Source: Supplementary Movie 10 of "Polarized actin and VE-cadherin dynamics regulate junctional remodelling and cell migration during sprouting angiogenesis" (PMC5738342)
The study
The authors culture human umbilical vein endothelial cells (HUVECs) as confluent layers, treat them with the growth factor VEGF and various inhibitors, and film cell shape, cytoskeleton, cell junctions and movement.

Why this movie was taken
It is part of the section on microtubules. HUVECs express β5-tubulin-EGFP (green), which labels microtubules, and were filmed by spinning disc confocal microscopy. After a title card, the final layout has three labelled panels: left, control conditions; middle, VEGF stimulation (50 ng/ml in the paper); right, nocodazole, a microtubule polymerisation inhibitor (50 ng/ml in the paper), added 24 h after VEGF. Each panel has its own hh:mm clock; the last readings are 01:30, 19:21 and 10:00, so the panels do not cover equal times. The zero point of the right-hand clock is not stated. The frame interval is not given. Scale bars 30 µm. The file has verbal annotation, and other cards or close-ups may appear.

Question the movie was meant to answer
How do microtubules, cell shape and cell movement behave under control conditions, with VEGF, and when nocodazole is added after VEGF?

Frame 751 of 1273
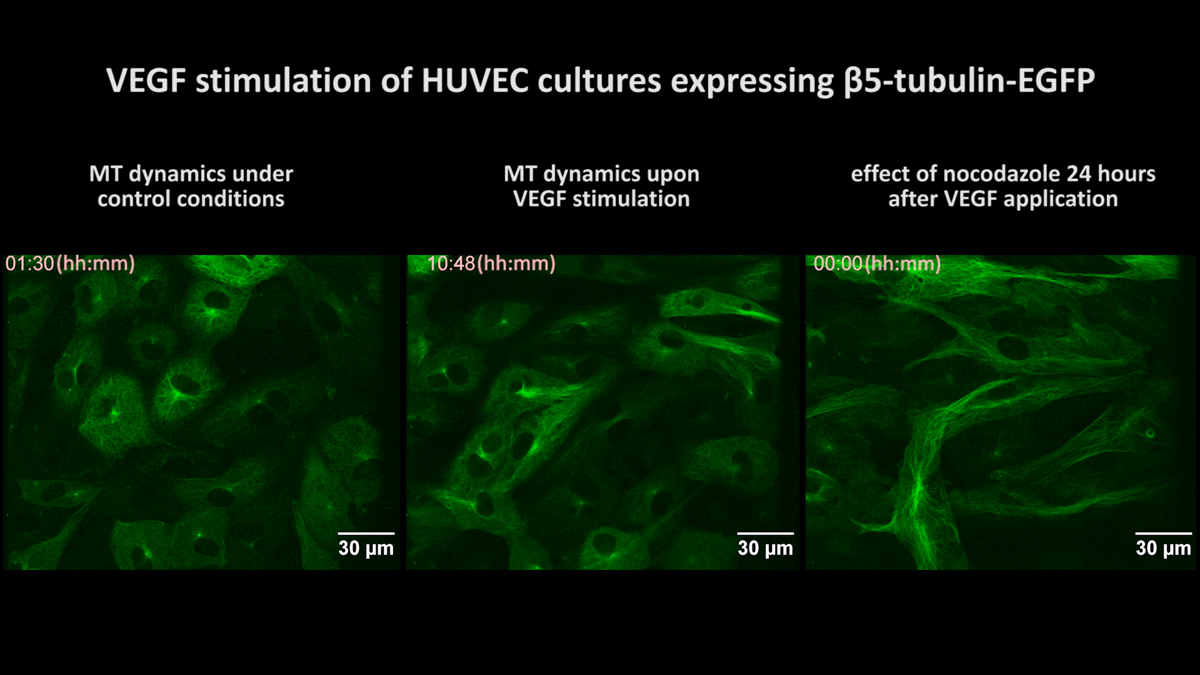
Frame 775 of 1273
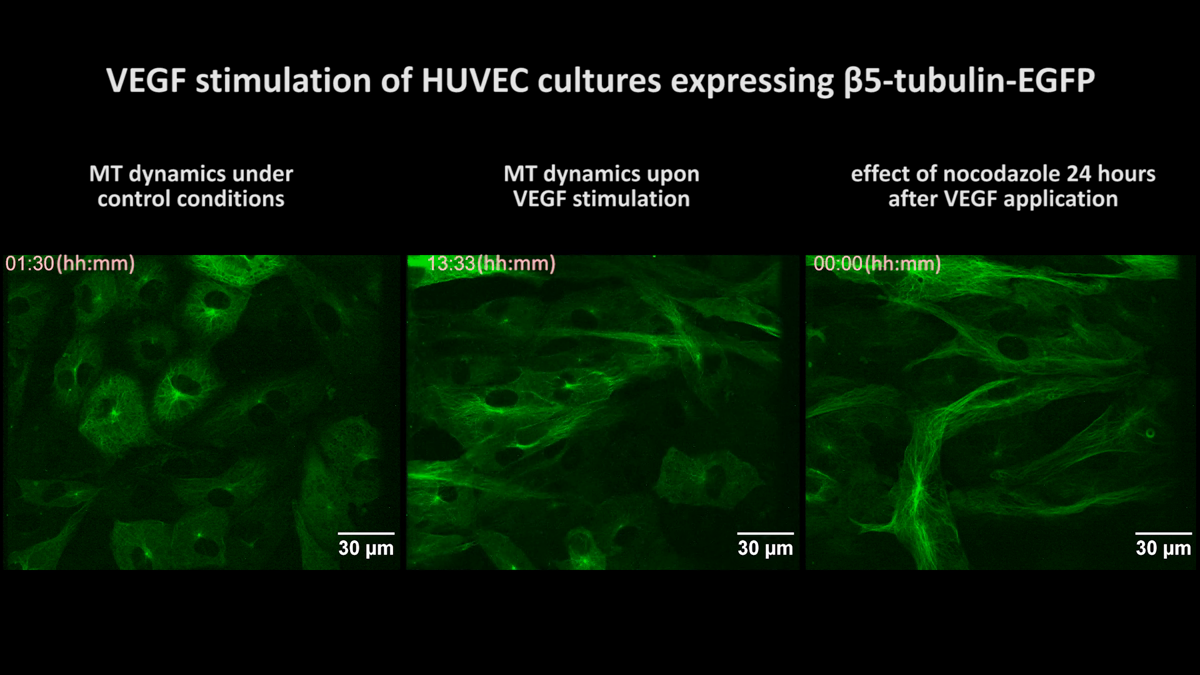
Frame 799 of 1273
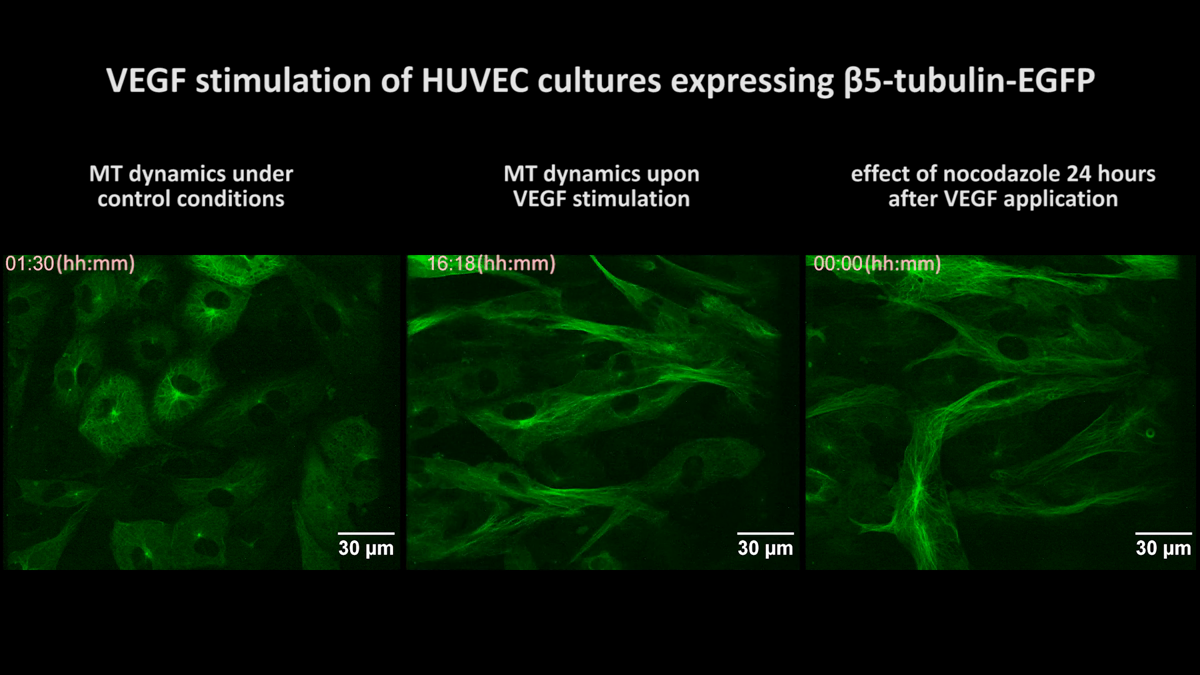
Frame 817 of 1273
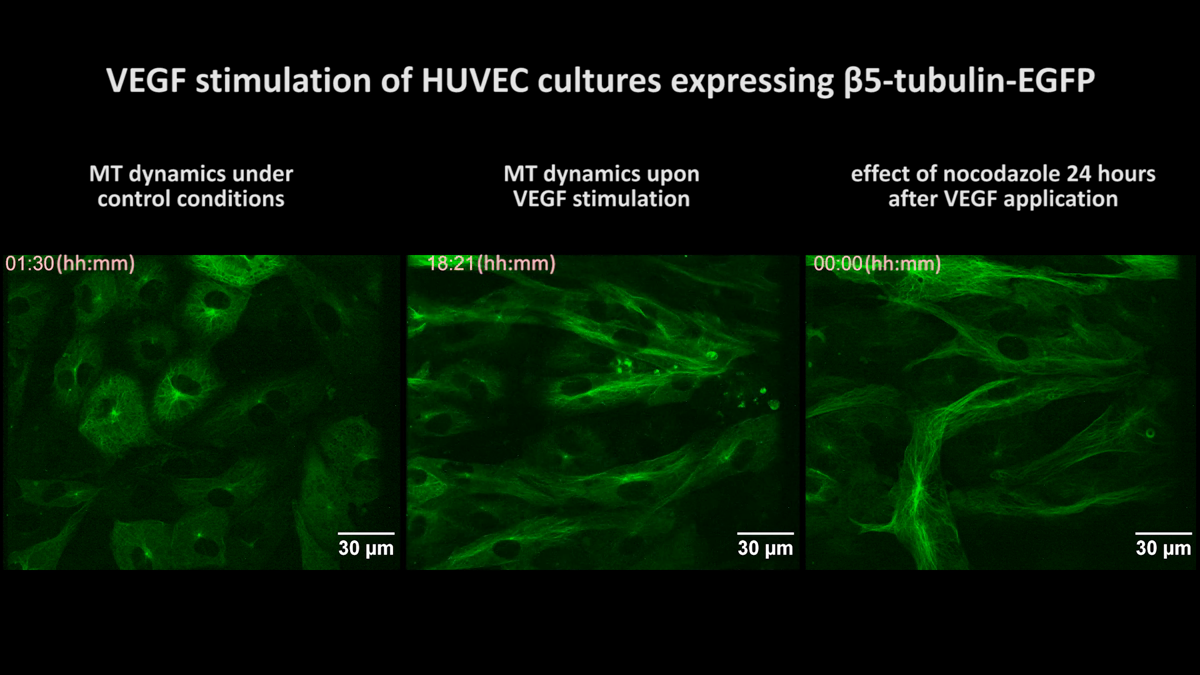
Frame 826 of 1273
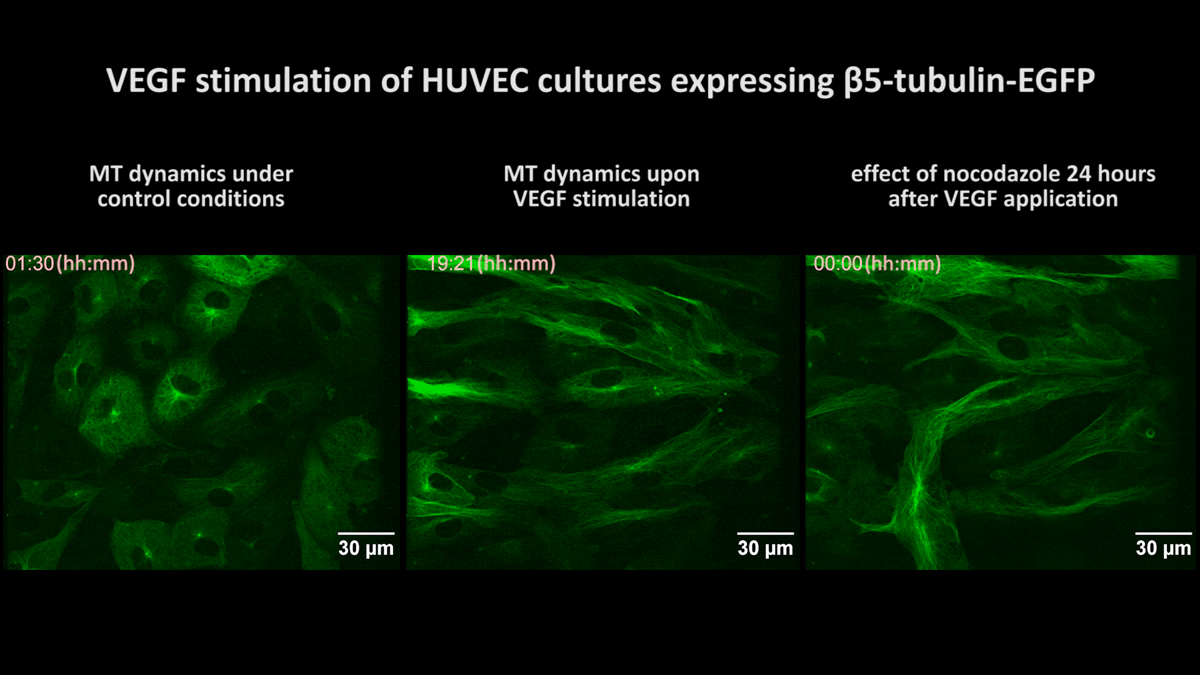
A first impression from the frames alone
A late-responding cell takes on a long tapered shape before dense microtubule bundles appear. Seen: at 13:33 this cell is still broad and polygonal. By 14:57 (earlier notes) it is tapered with a long tail and its nucleus has moved only about 10–15 µm. Fine parallel microtubules line the tail by 15:36. A second cell, the former left partner, formed a corner at 09:24 before its tight bundle at 10:48. Inference: in these cells microtubule order may follow shape and then stabilise it, with actomyosin, junctional pulling or crowding setting the axis. That would weaken the 'induces' part of the title-card claim while leaving 'maintains' intact. The signal is dim, so sparse early microtubules could have been missed.

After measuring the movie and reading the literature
Cell tail and its microtubules appear together
One vessel-lining cell changes from a broad polygon to a long tapered shape, and fibres are visible in its tail as soon as the tail is, so with frames about 20 minutes apart this movie does not show that shape comes before microtubule order.

The first reader saw a dim cell in the VEGF recording turn from a polygon into a tapered shape before dense microtubule bundles appeared, and proposed that shape leads and microtubules follow.

First, what could not be shown. Late frames are 18-21 minutes apart, so a shorter lag in either direction is invisible. A control I added also came out against my initial reading. When the tail is first visible, at 14:36, fibres seem to fill it and its measured order is 0.55, but a featureless tail of the same outline would give up to 0.43, and away from the edge the tail is not clearly above that control (0.43 against 0.42, then 0.24 against 0.40). By 14:57 the interior is above control (0.32 against 0.21). Order between the MTOC and the tail rises only from 15:15. For this cell the order of events is therefore open to within about one or two frames.

What is seen: the shape change is real (aspect ratio 1.87 at 13:33, 2.48 at 14:57, about 4 later), the nucleus moves about 18 µm toward the tail, and dense bundling strengthens late.

The second cell cited does not support shape first. Order toward its future corner is above noise at 08:42, when the edge is blunt, and peaks at 09:24 with the corner. The arrow-marked early cell extends while its tail-sector order becomes sustained, without a readable lead. It also shows a likely brief focal jump that hides its thin extension. Altogether shape is clearly first in 0 of 3 cells, order clearly first in 1 of 3, unresolved in 2 of 3. The MTOC faces the extension in 2 of 3.

Cause is untested here. The paper states that elongation occurs in the MTOC half and shows that nocodazole given before VEGF blocks elongation (Fig. 6c-e). That is the initiation test the first reader requested; it shows requirement, not that microtubules choose the direction. The paper's model lists loss of tension beside polar microtubule activity before elongation. Shape-led microtubule alignment is published for fly epithelium (PMC5093320), and HUVECs without CAMSAP2 start protrusions but do not stabilise them (PMC5898915).

I conclude that shape-first is not supported by this movie, though for the focal cell it is not excluded. What remains is an ordinary case of the paper's own description.

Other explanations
1. Timing unresolvable: order and shape change within one sampling step and neither lead can be read. About 25%. For: 18-21 min frames, borderline control at 14:36. Against: the second cell gives a lead over about two frames.
2. Shape first, microtubules follow and stabilise (first reader). About 15%. For: focal-cell MTOC-to-tail order and whole-side order rise after the taper; the 14:36 interior is not above control. Against: visible fibres at 14:36 and the second cell's early order; 0 of 3 cells clearly show it.
3. Focus or overlap creating the apparent timing. About 5%. For: what looks like a focal jump hides the early cell's extension at 00:48 (inferred), and from 14:57 the tail overlaps a neighbour and another cell's bundle. Against: panel sharpness is flat at 775-799 (0.137-0.156), though that index also missed the 00:48 jump.
4. Junction pulling or crowding sets the axis: untested, no actin, junction or force signal; compatible with all of the above.

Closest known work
Nearest: PMC5738342 (source; opened): same experiment; MTOC-side elongation and nocodazole pretreatment. Left as new: only per-cell timing, which is unresolved here.
PMC5093320 (opened): in Drosophila epithelium alignment and elongation are simultaneous, and perturbation shows microtubules follow shape. Same idea as the finding; different tissue.
PMC2982804 (opened): on adhesive lines microtubules align as cells elongate and are needed for extension; fly and HeLa cells.
PMC5898915 (opened): HUVECs lacking CAMSAP2 start protrusions but cannot mature them into stable microtubule-populated ones; 3D gel.
PMC5665473 and PMC11420013: abstracts only.

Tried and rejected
My first claim that tail order at 14:36 equals a dense bundle: withdrawn, because the tail outline alone accounts for much of it. The claim that most early-cell lengthening follows order: withdrawn, length not measured. MTOC-side extension as a rule: narrowed to 2 of 3 cells. Second-cell aspect ratio by threshold: mask merged with neighbours. Repeated frames: none in the window. Movie 11 shows tapered cells with actin-rich spikes but no tubulin; Movie 5 shows shape only.

